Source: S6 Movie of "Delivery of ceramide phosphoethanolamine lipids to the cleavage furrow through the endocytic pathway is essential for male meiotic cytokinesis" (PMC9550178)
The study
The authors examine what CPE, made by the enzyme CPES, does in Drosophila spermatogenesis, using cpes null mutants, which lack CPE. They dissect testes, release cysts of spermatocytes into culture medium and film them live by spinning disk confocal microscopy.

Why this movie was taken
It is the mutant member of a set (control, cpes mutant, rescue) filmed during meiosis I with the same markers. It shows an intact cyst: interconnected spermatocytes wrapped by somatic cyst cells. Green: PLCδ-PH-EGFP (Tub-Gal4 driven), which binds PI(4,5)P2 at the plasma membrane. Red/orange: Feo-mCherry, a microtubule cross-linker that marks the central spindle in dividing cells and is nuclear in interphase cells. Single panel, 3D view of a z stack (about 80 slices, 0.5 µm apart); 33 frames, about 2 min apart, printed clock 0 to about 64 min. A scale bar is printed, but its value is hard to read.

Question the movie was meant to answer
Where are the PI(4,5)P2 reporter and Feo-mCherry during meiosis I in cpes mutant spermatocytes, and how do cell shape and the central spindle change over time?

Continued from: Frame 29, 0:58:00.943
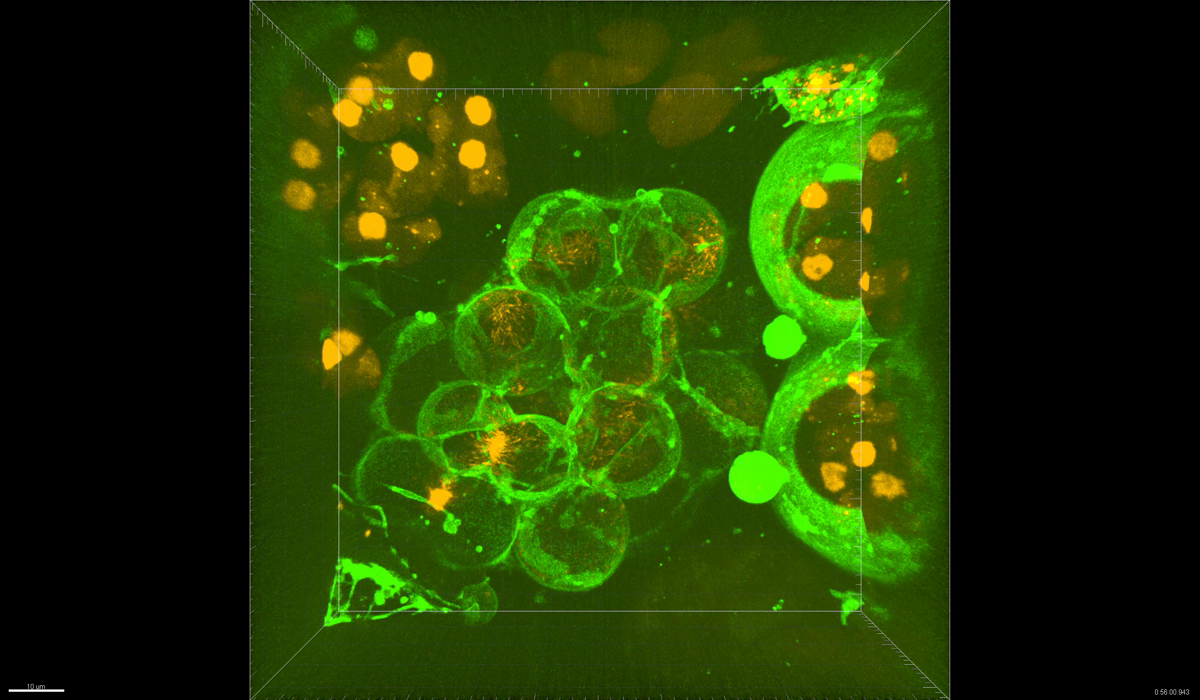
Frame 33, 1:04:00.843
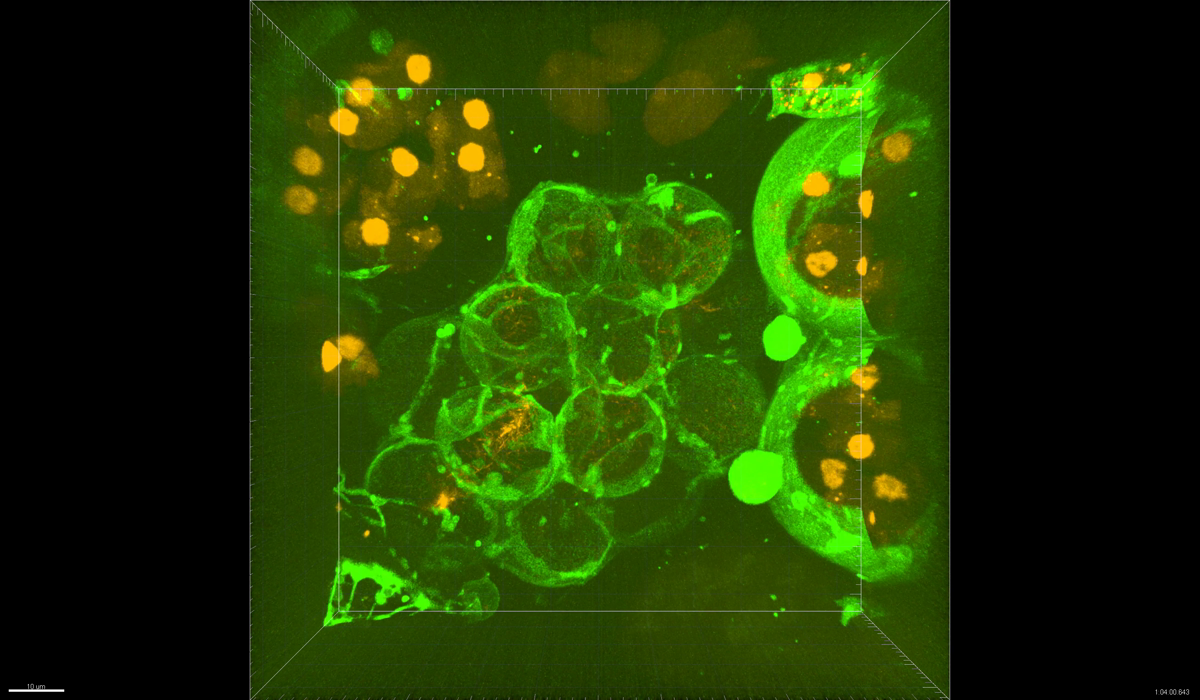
The last spermatocytes are now taking apart their central spindles, and no division is seen to finish. Over about 8 minutes, the upper right cell's Feo-mCherry cluster scatters along the cortex and fades to specks. The top, upper left and central cells keep only faint fibres. The neighbour's dense star splays into a loose brush, and its outline, notched earlier, is rounded again.

The lower-left latecomer is the exception in shape. Around 58 to 60 minutes it has a waist of about 10 µm between lobes of about 15 to 17 µm, with the Feo star inside. The star then dims and its far margin can no longer be traced, so whether this furrow regresses or holds is not shown.

The PI(4,5)P2 reporter still outlines the cells, making its wholesale loss from the plasma membrane an unlikely cause, though a local equatorial deficit cannot be excluded. Without CPE, spermatocytes thus build midzones and can start furrows, but the furrows stop early or relax, probably through poor membrane supply or ring anchoring. No bright Feo-filled nucleus has returned; none is evident in the control cyst at 70 minutes either, so this says little about meiotic exit.

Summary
Sister spermatocytes in this cyst pass through meiosis I together but minutes apart. Normally, Feo-bundled antiparallel microtubules form a central spindle that helps guide the contractile ring, while PI(4,5)P2 helps hold the ring to the membrane.

At 0 min the CPE-deficient cells are round, with only diffuse Feo-mCherry. From about 8 to 24 min, Feo moves onto fibres and then into wide bands and rings reaching the cortex. Around 24–36 min several cells lengthen along their spindle axis, as in late anaphase, and some outlines indent shallowly. By 42 min the clearest notch has flattened, while two other cells become notched beside their bands. From about 36 to 48 min Feo gathers in one cell after another into dense stars with radiating fibres. These then loosen and fade, and the notched cells become round again. The last sister furrows furthest, to a waist of about 10 µm between lobes of 15–17 µm at 60 min. By 64 min Feo in the cyst is back near its starting level, and no visible cell has completed division. Midzone assembly, compaction and disassembly therefore run without CPE; furrows start but do not finish.

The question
The movie answers this well for midzone and shape. The PI(4,5)P2 reporter stays on the plasma membrane throughout and also marks internal strands, with no convincing equatorial band; none stands out in the control film either. Feo-mCherry is diffuse at 0 min, forms cortex-reaching bands and rings at 16 min, spans oval, shallowly indented cells at 36 min, is compacted into stars in several cells at 48 min and is mostly lost by 64 min. Cells go from round to oval and partly notched, and most return to round.

In the paper's control and rescue films with the same markers, midzones also shrink to compact spots and fade, but there the cells divide, so failed ingression most likely follows from CPE loss. Less clear are local PI(4,5)P2 levels, because cells overlap, and the fate of the last furrow.

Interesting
1. Feo compacts into stars although the membrane closes little (about 7 µm of Feo inside a waist of about 12 µm at 46–48 min in one cell). Control midzones also compact into spots with radiating fibres, so the star itself may be normal and only the open membrane abnormal. In the paper's myosin II film of the same mutant, a Feo star of about 8 µm lies inside a myosin ring of about 14 µm, which argues against a closing ring gathering it and favours motors. I am fairly sure. Inhibiting myosin, or depleting Klp3A after anaphase onset, would test this.

2. Furrows start and then relax. In the myosin II film, one mutant ring narrows from about 19 to 11 µm and then reopens to 19 µm, so rings form and contract but do not hold. I am confident of the reopening, unsure whether membrane supply or ring anchoring fails. Imaging anillin with a membrane marker and newly delivered Rab11 vesicles would separate these.

3. Spermatocytes dismantle their midzones on individual delays: the lower-right sister by 48 min, the lower-left latecomer still dimming at 64 min. Disassembly may follow each cell's own meiotic exit clock, whether or not it divides. I am moderately sure; a cyclin B reporter with chromosome markers would test this.

